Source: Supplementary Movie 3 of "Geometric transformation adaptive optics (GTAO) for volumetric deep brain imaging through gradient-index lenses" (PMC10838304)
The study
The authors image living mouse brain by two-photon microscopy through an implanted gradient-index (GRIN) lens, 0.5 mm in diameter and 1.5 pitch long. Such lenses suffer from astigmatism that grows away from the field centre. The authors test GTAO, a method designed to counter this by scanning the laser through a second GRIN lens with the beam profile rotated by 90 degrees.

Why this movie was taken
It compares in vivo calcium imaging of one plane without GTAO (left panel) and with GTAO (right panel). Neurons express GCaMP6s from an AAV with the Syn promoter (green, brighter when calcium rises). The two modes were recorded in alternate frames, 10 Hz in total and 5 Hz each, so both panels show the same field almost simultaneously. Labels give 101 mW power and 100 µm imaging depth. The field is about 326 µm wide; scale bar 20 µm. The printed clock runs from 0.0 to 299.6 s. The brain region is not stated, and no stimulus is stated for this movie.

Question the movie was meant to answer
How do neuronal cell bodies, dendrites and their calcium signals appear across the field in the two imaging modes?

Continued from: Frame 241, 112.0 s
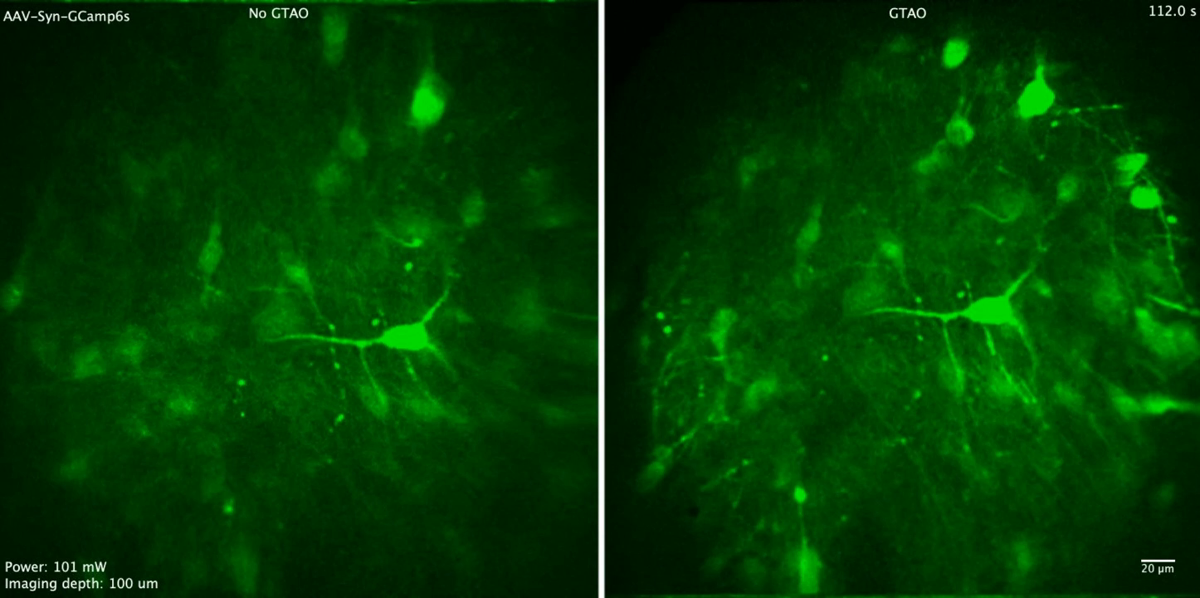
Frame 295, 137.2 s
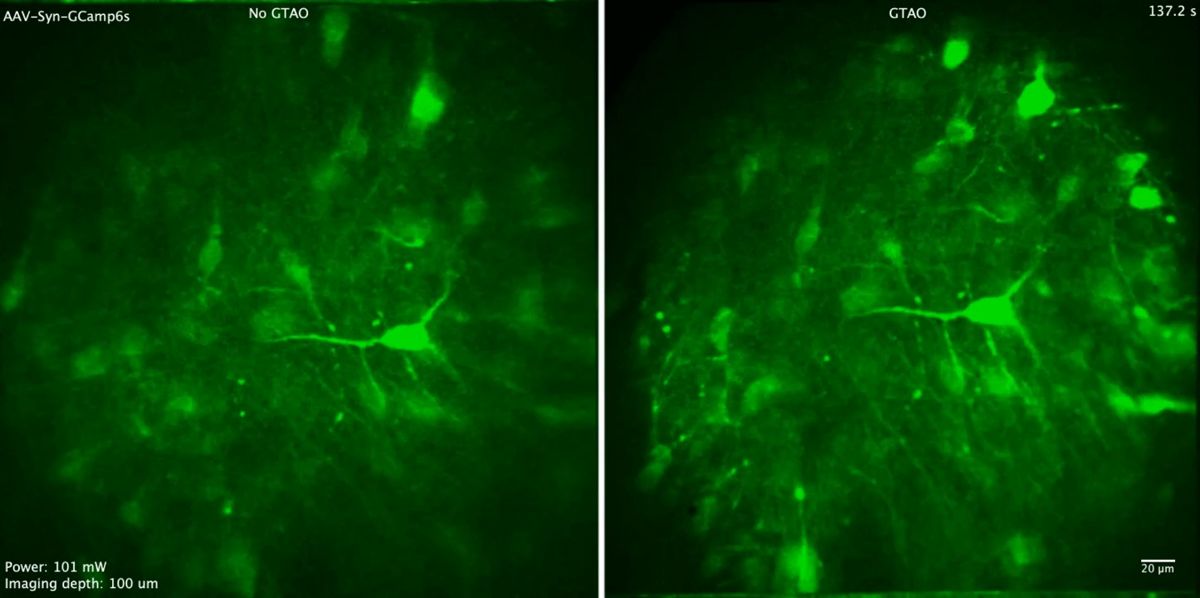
The tissue is mostly quiet here, yet single neurons fire separately before shared activity starts again. Near 120 to 122 s the soma beside the main dendrite's tip brightens by about a third within roughly three seconds in both modes while its neighbours and the neuropil do not, then declines slowly over the next ten. A rise confined to one cell suits its own burst of spikes better than movement. Between about 127 and 130 s the central neuron's side branch, main dendrite and far descending dendrite brighten together in both modes and then weaken, again without a change in neuropil, probably another burst with back-propagating spikes.

Slow drift may act meanwhile. With GTAO, a soma with a darker centre emerges below the bright peripheral pair by about 120 s and is clearest near 129 to 132 s, while the spindle-shaped cell dims in both modes, though that cell may also be clearing calcium.

From about 135 s the neuropil and fine oblique processes strengthen and the spindle-shaped cell rises again, as in earlier episodes, so shared calcium entry is probably beginning. The brain also moves briefly near 136 to 137 s, when the dark-centred soma is lost and the peripheral soma flashes brighter.

The central soma stays saturated, so strong expression or raised resting calcium probably adds to its bursts.

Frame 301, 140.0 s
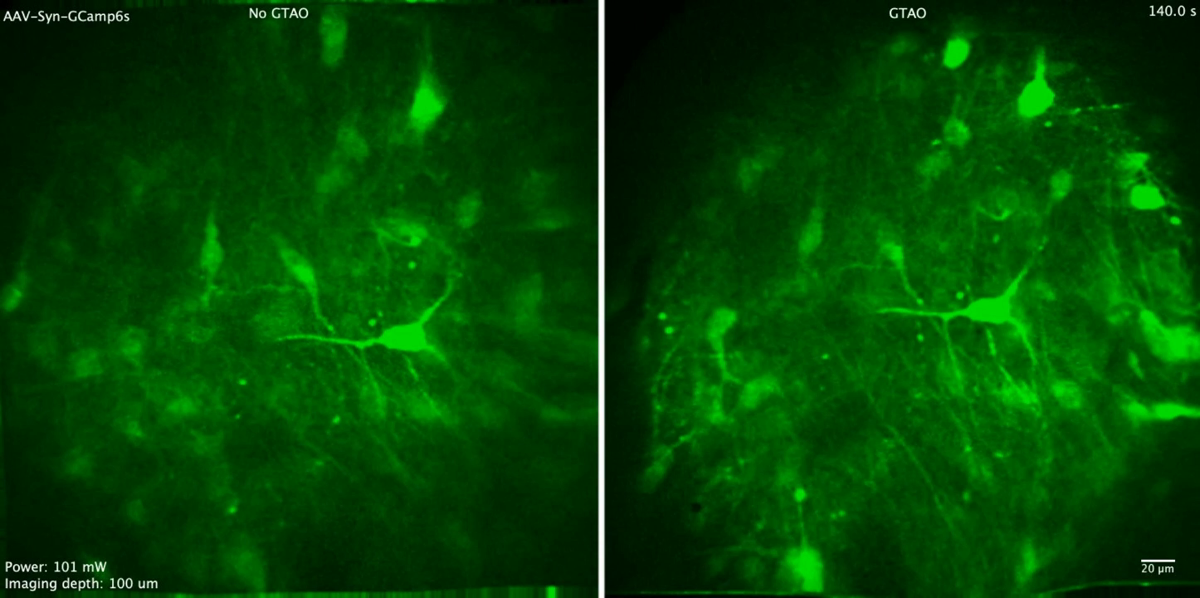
A third episode of shared activity probably builds here, with calcium entering many cells while the brain again shifts in depth. The tissue changes little until about 138 s, then the neuropil and fine oblique processes beneath the central neuron strengthen through 139 and 140 s. With GTAO, a peripheral soma beyond the central neuron goes from blurred and dim to very bright, a rounded soma appears between them, and a neuron on the opposite side brightens along its soma and forked process. Such rises over one to two seconds, in cells far apart, fit spiking driven by common input.

Movement also contributes. The central neuron's main dendrite loses its far tip in both modes and the soma beside it fades, although that soma brightened in earlier episodes. The beaded peripheral process gives way to several fine parallel ones, probably at a different depth. The recurring pairing of movement and activity suggests an arousal or locomotor state, but behaviour is not shown.

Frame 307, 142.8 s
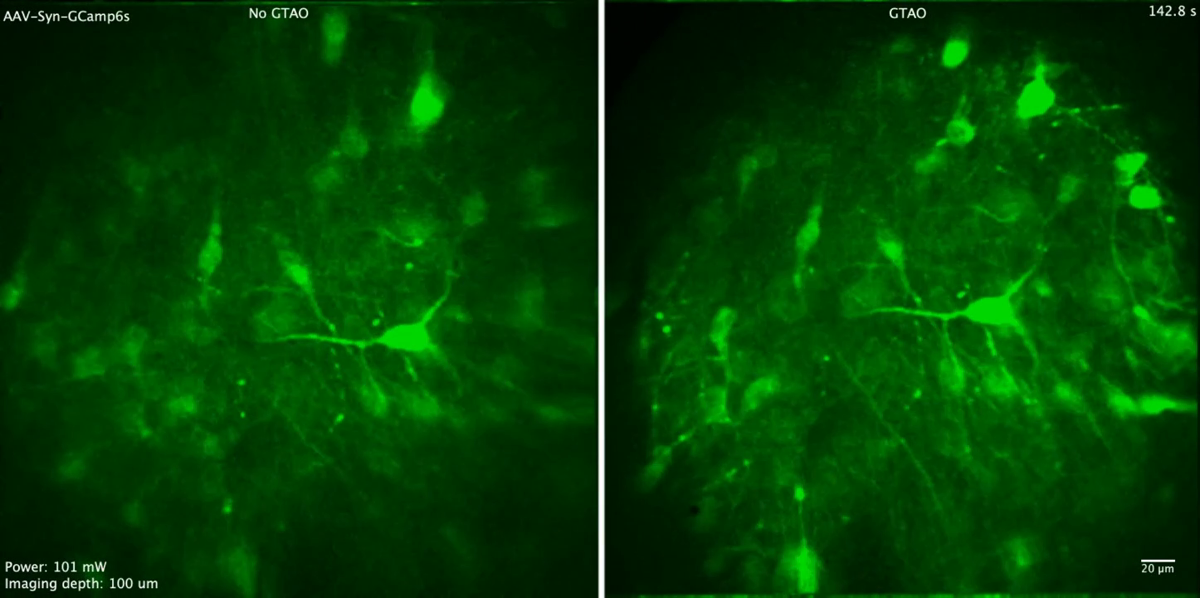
The third episode of shared activity probably peaks near 140.8 s and then subsides, as firing falls and neurons pump calcium out. The neuropil around and beneath the central neuron is brightest then and dims in both modes through 141.8 and 142.8 s. The oblique process beneath it is clear with GTAO at 141.8 s and weaker a second later, with its course unchanged, which suits calcium clearance.

The tissue also moves back toward its earlier depth, mostly between 140.8 and 141.8 s. The central neuron's main dendrite regains its far tip, the dim soma beside it returns, and the long descending branches shorten. With GTAO, a long curved process appears between the bright peripheral pair and the peripheral soma beyond the central neuron, and persists while that soma dims. It probably is that soma's dendrite. A process gained as its soma fades points to refocusing, so my 140.0 s note probably gave too much weight to spiking for that soma's sudden brightness.

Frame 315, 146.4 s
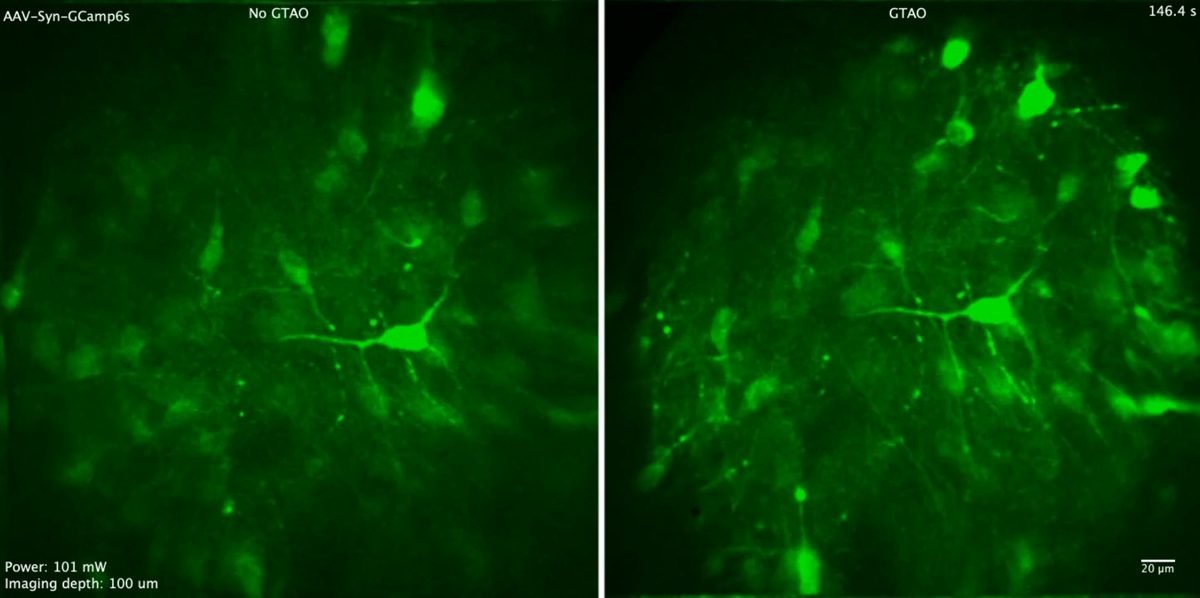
The neurons are probably clearing the last calcium of the third episode, while the brain makes one more brief excursion in depth and then settles. The neuropil around the central neuron and the soma beside its main dendrite's tip dim gradually to 146.4 s in both modes, and with GTAO the long oblique process beneath is nearly lost. Loss over a few seconds suits calcium extrusion after firing falls, although a small residual depth offset could also remove a thin process.

The excursion itself is clearest at 143.6 s with GTAO: the curved process leading to the peripheral soma becomes faint and broken and the varicosities crossing the main dendrite fade, while the descending dendrite nearest the soma's far side gains length. By 144.6 s these changes have largely reversed. Such fast, opposite and reversible changes suit movement better than GCaMP6s decay, and support refocusing as the reason the curved process appeared earlier.

The middle descending dendrite ends as a clearer beaded line while the central soma stays bright, so its calcium remains hard to judge.

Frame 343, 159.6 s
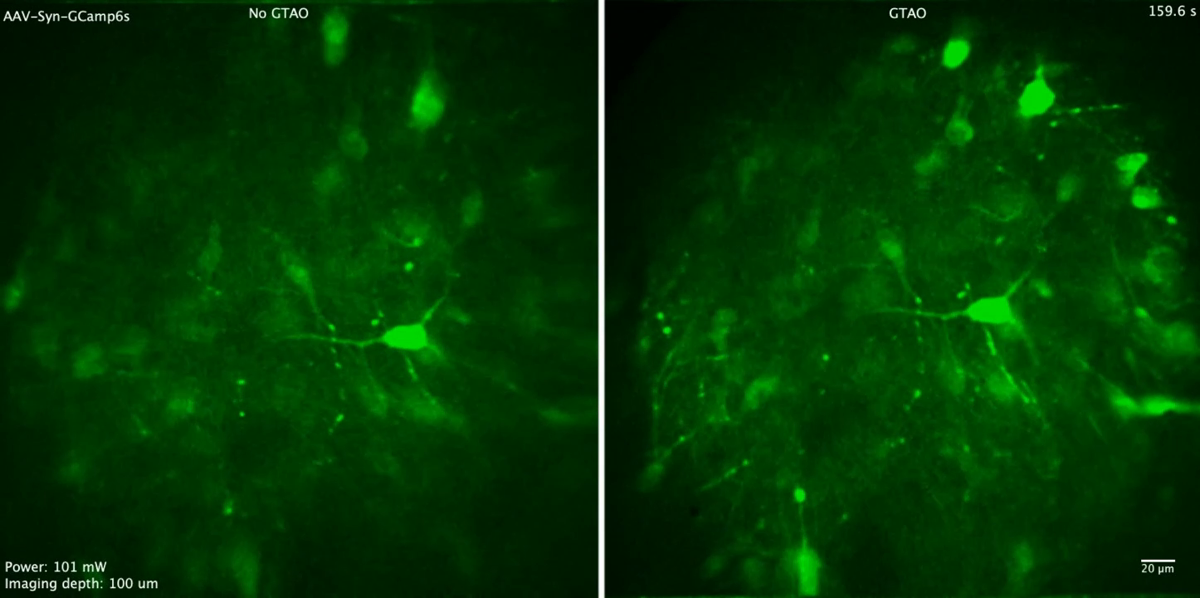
The neurons are probably back in a quiet state, while the brain slides slowly in depth after the third episode. Much as in the quiet period near 120 to 132 s, a soma with a darker centre becomes clear below the bright peripheral pair with GTAO, from about 151 s, as the spindle-shaped cell beyond the main dendrite's tip dims in both modes. The same pairing suggests the tissue relaxes toward a similar resting depth after movement. The dark centre fits a plane cutting through a nucleus that excludes GCaMP6s.

The central neuron's side branch and the descending dendrite nearest the soma's far side fade gradually, while its middle descending dendrite stays a clear beaded line and the varicosities crossing the main dendrite sharpen. Such opposite changes within one dendritic tree suit drift better than calcium clearance, although falling calcium could contribute to the fading branches. The neuropil dims slightly and shows no new shared rise at the sampled times. The central soma stays too bright to judge.

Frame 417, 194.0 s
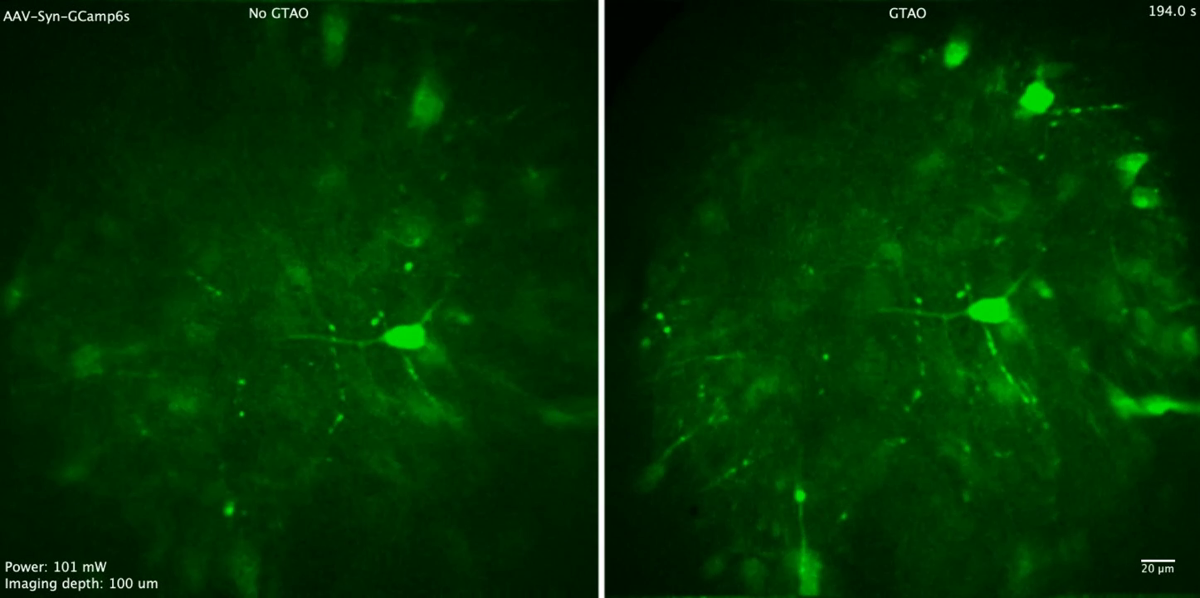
The neurons probably remain in a quiet state while the brain keeps drifting slowly in depth, with no shared calcium rise like the earlier episodes. With GTAO, the dark-centred soma below the bright peripheral pair blurs by about 171 s, and a second dark-centred soma near the upper neuron fades steadily through the interval and is nearly lost by about 188 s. Gradual, staggered losses suit cells at different depths leaving the plane. This weakens my idea that the tissue settles at a particular resting depth, since it drifts on.

The central neuron's main dendrite strengthens modestly from about 165 s in both modes, mostly toward its tip, holds until about 180 s and then fades. Its side branch keeps weakening with little recovery. A small rise in calcium could brighten the main dendrite, but branches changing differently suit a plane sliding along the dendritic tree, and the middle descending process and crossing varicosities stay clear throughout. The neuropil also dims in both modes, so declining baseline calcium or some bleaching may contribute.

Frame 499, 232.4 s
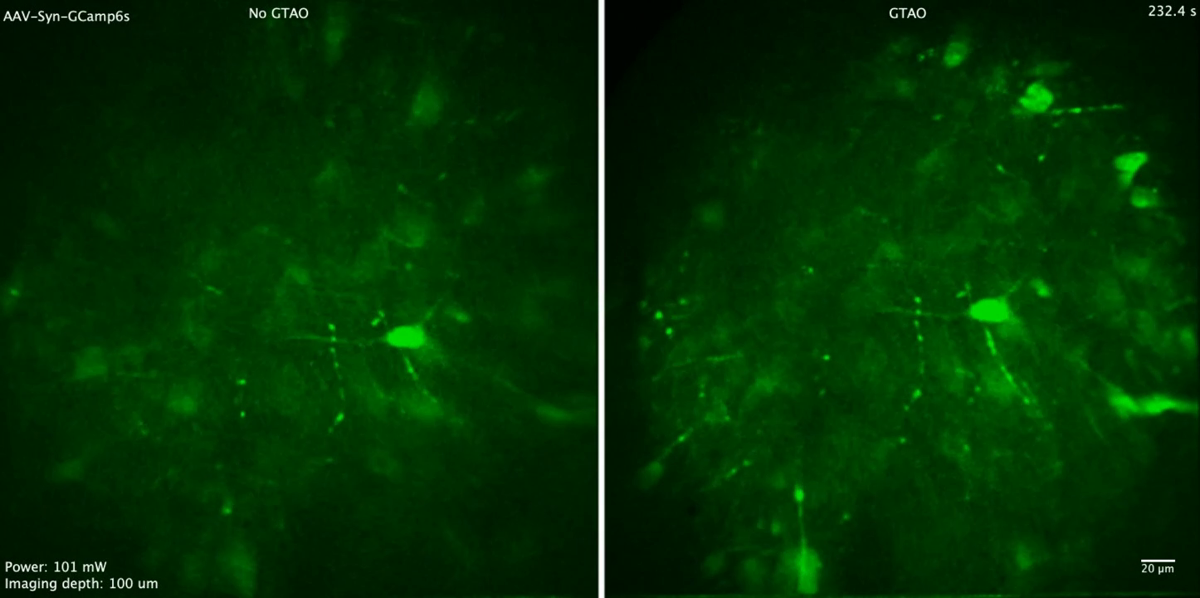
The neurons pass through one weak shared calcium rise and then return to quiet, while the brain keeps drifting slowly in depth. From about 206 s the neuropil brightens by roughly a twentieth over about half of the field in both modes, peaking near 209 to 210 s. The spindle-shaped cell beyond the main dendrite's tip brightens by about half, again in both modes, the long oblique process reappears in its old place, and all fade within a few seconds, the spindle-shaped cell losing half its gain in about 3 s. The fine pattern of the tissue does not jump, so common input is a better explanation than a focus change.

Drift better explains what follows. The central neuron's main dendrite weakens by 232.4 s, while the varicosities crossing it become a clearer string in both modes. The bright punctum above the soma persists without GTAO past 220 s but fades by about 231 s. Brief depth excursions, over within a second or two, also occur near 216 and 222 s, so the brain is not only sliding smoothly.

The upper neuron, saturated until about 215 s, becomes patchy with darker areas with GTAO by 232.4 s and dims steadily without it. The plane may be entering its GCaMP6s-poor nucleus or leaving the cell, though falling calcium could also bring it below saturation.

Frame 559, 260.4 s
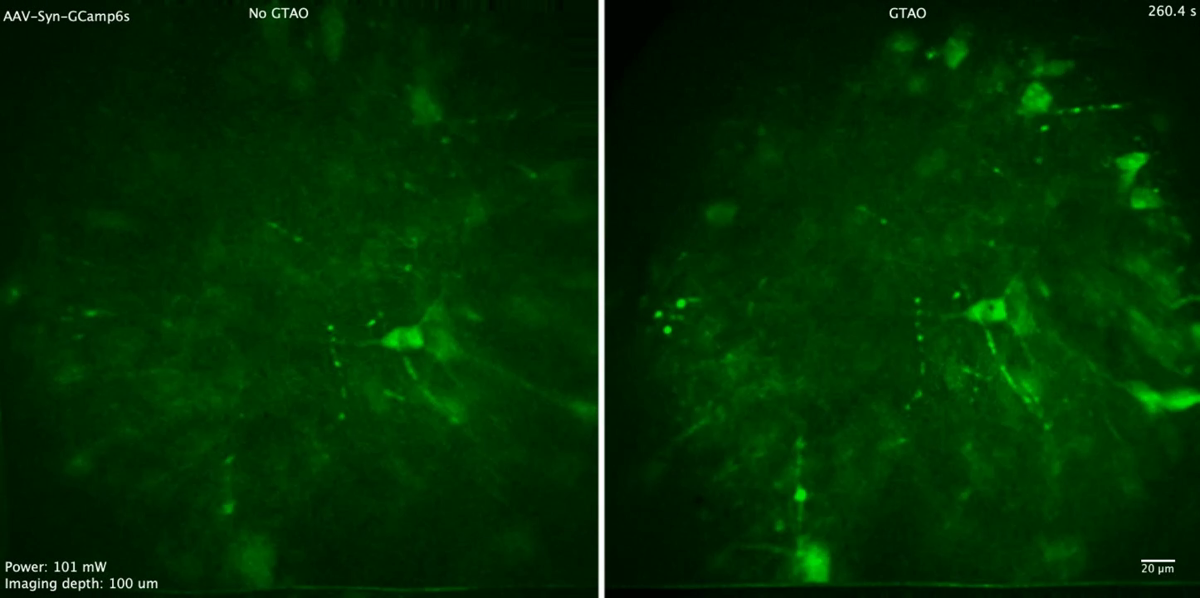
The brain stops merely drifting and moves abruptly in depth, bringing a new level of the central neuron into the plane, while shared calcium rises twice. The main dendrite is nearly lost and the central soma falls below saturation from about 241 s, and a dimmer soma emerges against it by about 245 s. The largest step comes between 246 and 249 s in both modes, after which the tissue never regains its earlier pattern; further brief excursions follow near 254 and 260.4 s. During such moments a small dark area shows inside the central soma, clearest near 255 and at 260.4 s, and it fills in between them. A dark area that comes and goes within about a second suits a plane dipping through the GCaMP6s-poor nucleus, since calcium clearance and re-entry would be slower.

The neuropil rises across most of the field from 247 to 250 s and, more weakly, near 255 s, with the long oblique processes and the spindle-shaped cell, and fades within a few seconds each time. Both rises coincide with movement. Common input probably contributes, because many structures brighten at once and dim over seconds, but refocusing cannot be excluded. The upper neuron brightens sharply with the first and then declines, which either cause could produce.

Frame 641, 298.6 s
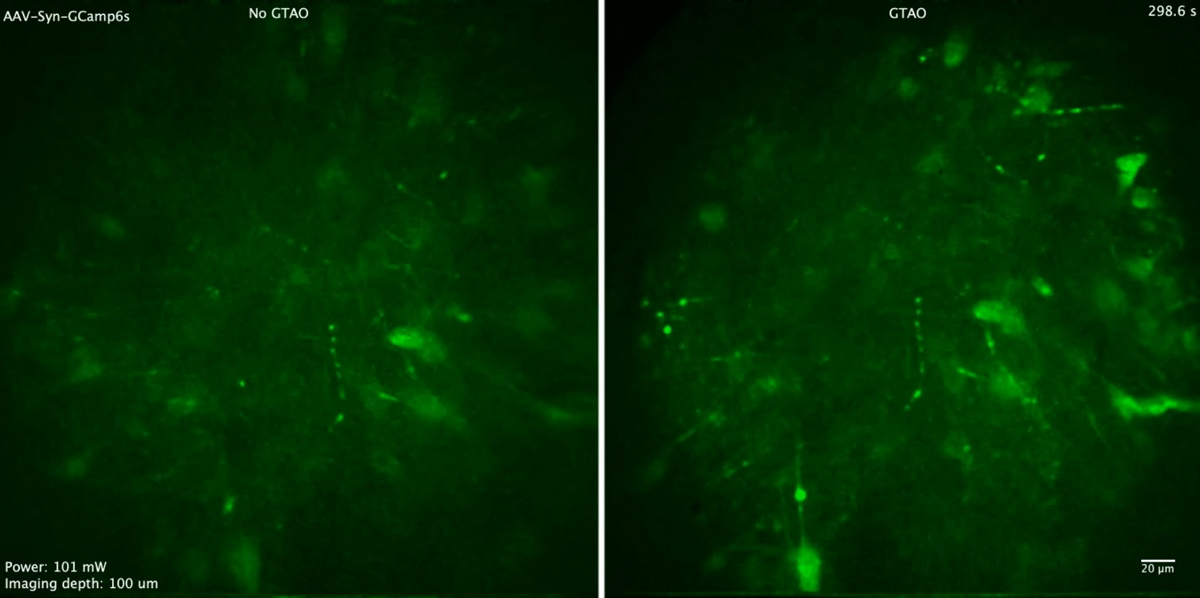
The brain springs back from its last excursion within about a second, then drifts slowly, carrying the plane out of the central neuron's soma. By 262 s the dark area inside the soma has filled in, the middle descending process has shortened again, and a compact bright body beside the soma and a diffuse one beneath it have regained their brightness. Both had been visible before the excursion, so they are neighbours returning to the plane rather than new arrivals. So fast a reversal strengthens the reading that the dark area was a nucleus briefly cut by the plane.

Similar brief excursions recur near 272, 277, 283, 289 and 295 s, some caught in only one mode, at intervals of roughly six seconds. A recurring movement of the animal could cause this; its source is not shown, and faster rhythms such as breathing would be missed between the compared moments.

From about 273 s the central soma dims by about a quarter in both modes. The upper neuron's soma also fades to a faint outline by 298.6 s, yet with GTAO its beaded process stays sharp. Cells leaving the plane explain this best, although lower calcium or bleaching may contribute. The crossing varicosities remain clear in both modes. The neuropil shows at most a small bump near 272 s, together with an excursion, and no large shared rise.

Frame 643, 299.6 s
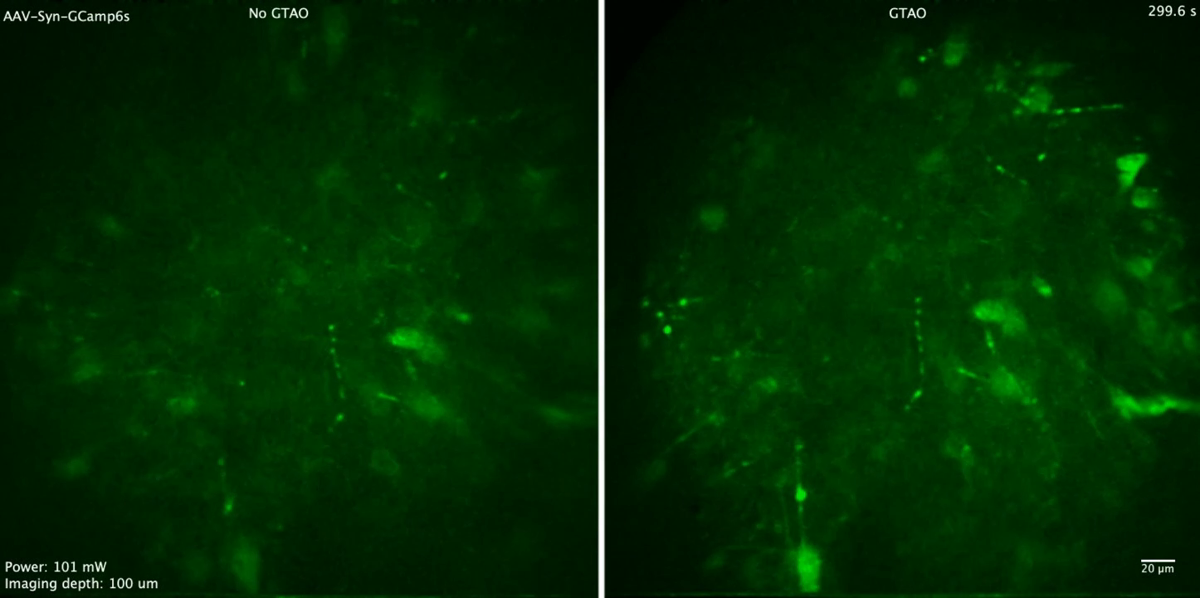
The neurons stay largely quiet through this last second, probably with one small movement in depth. The central soma dims slightly in both modes and its edge becomes less even, continuing its exit from the plane. A fall that small could also be calcium clearance. The varicosities beside it and the stubs of its dendrites hold their place and brightness.

Farther out, a neuron whose thin process carries a swelling loses the outer stretch of that process with GTAO, while a short segment beyond the swelling becomes traceable without it. Without GTAO, a faint soma with a darker centre also emerges below the central cell. Such mixed gains and losses suit movement better than spiking, and neuropil shows no clear shared rise.

The thin process, the beaded process beside the upper neuron and the bright peripheral pair remain much clearer with GTAO. Sharper focus does not by itself separate calcium changes from tissue movement.

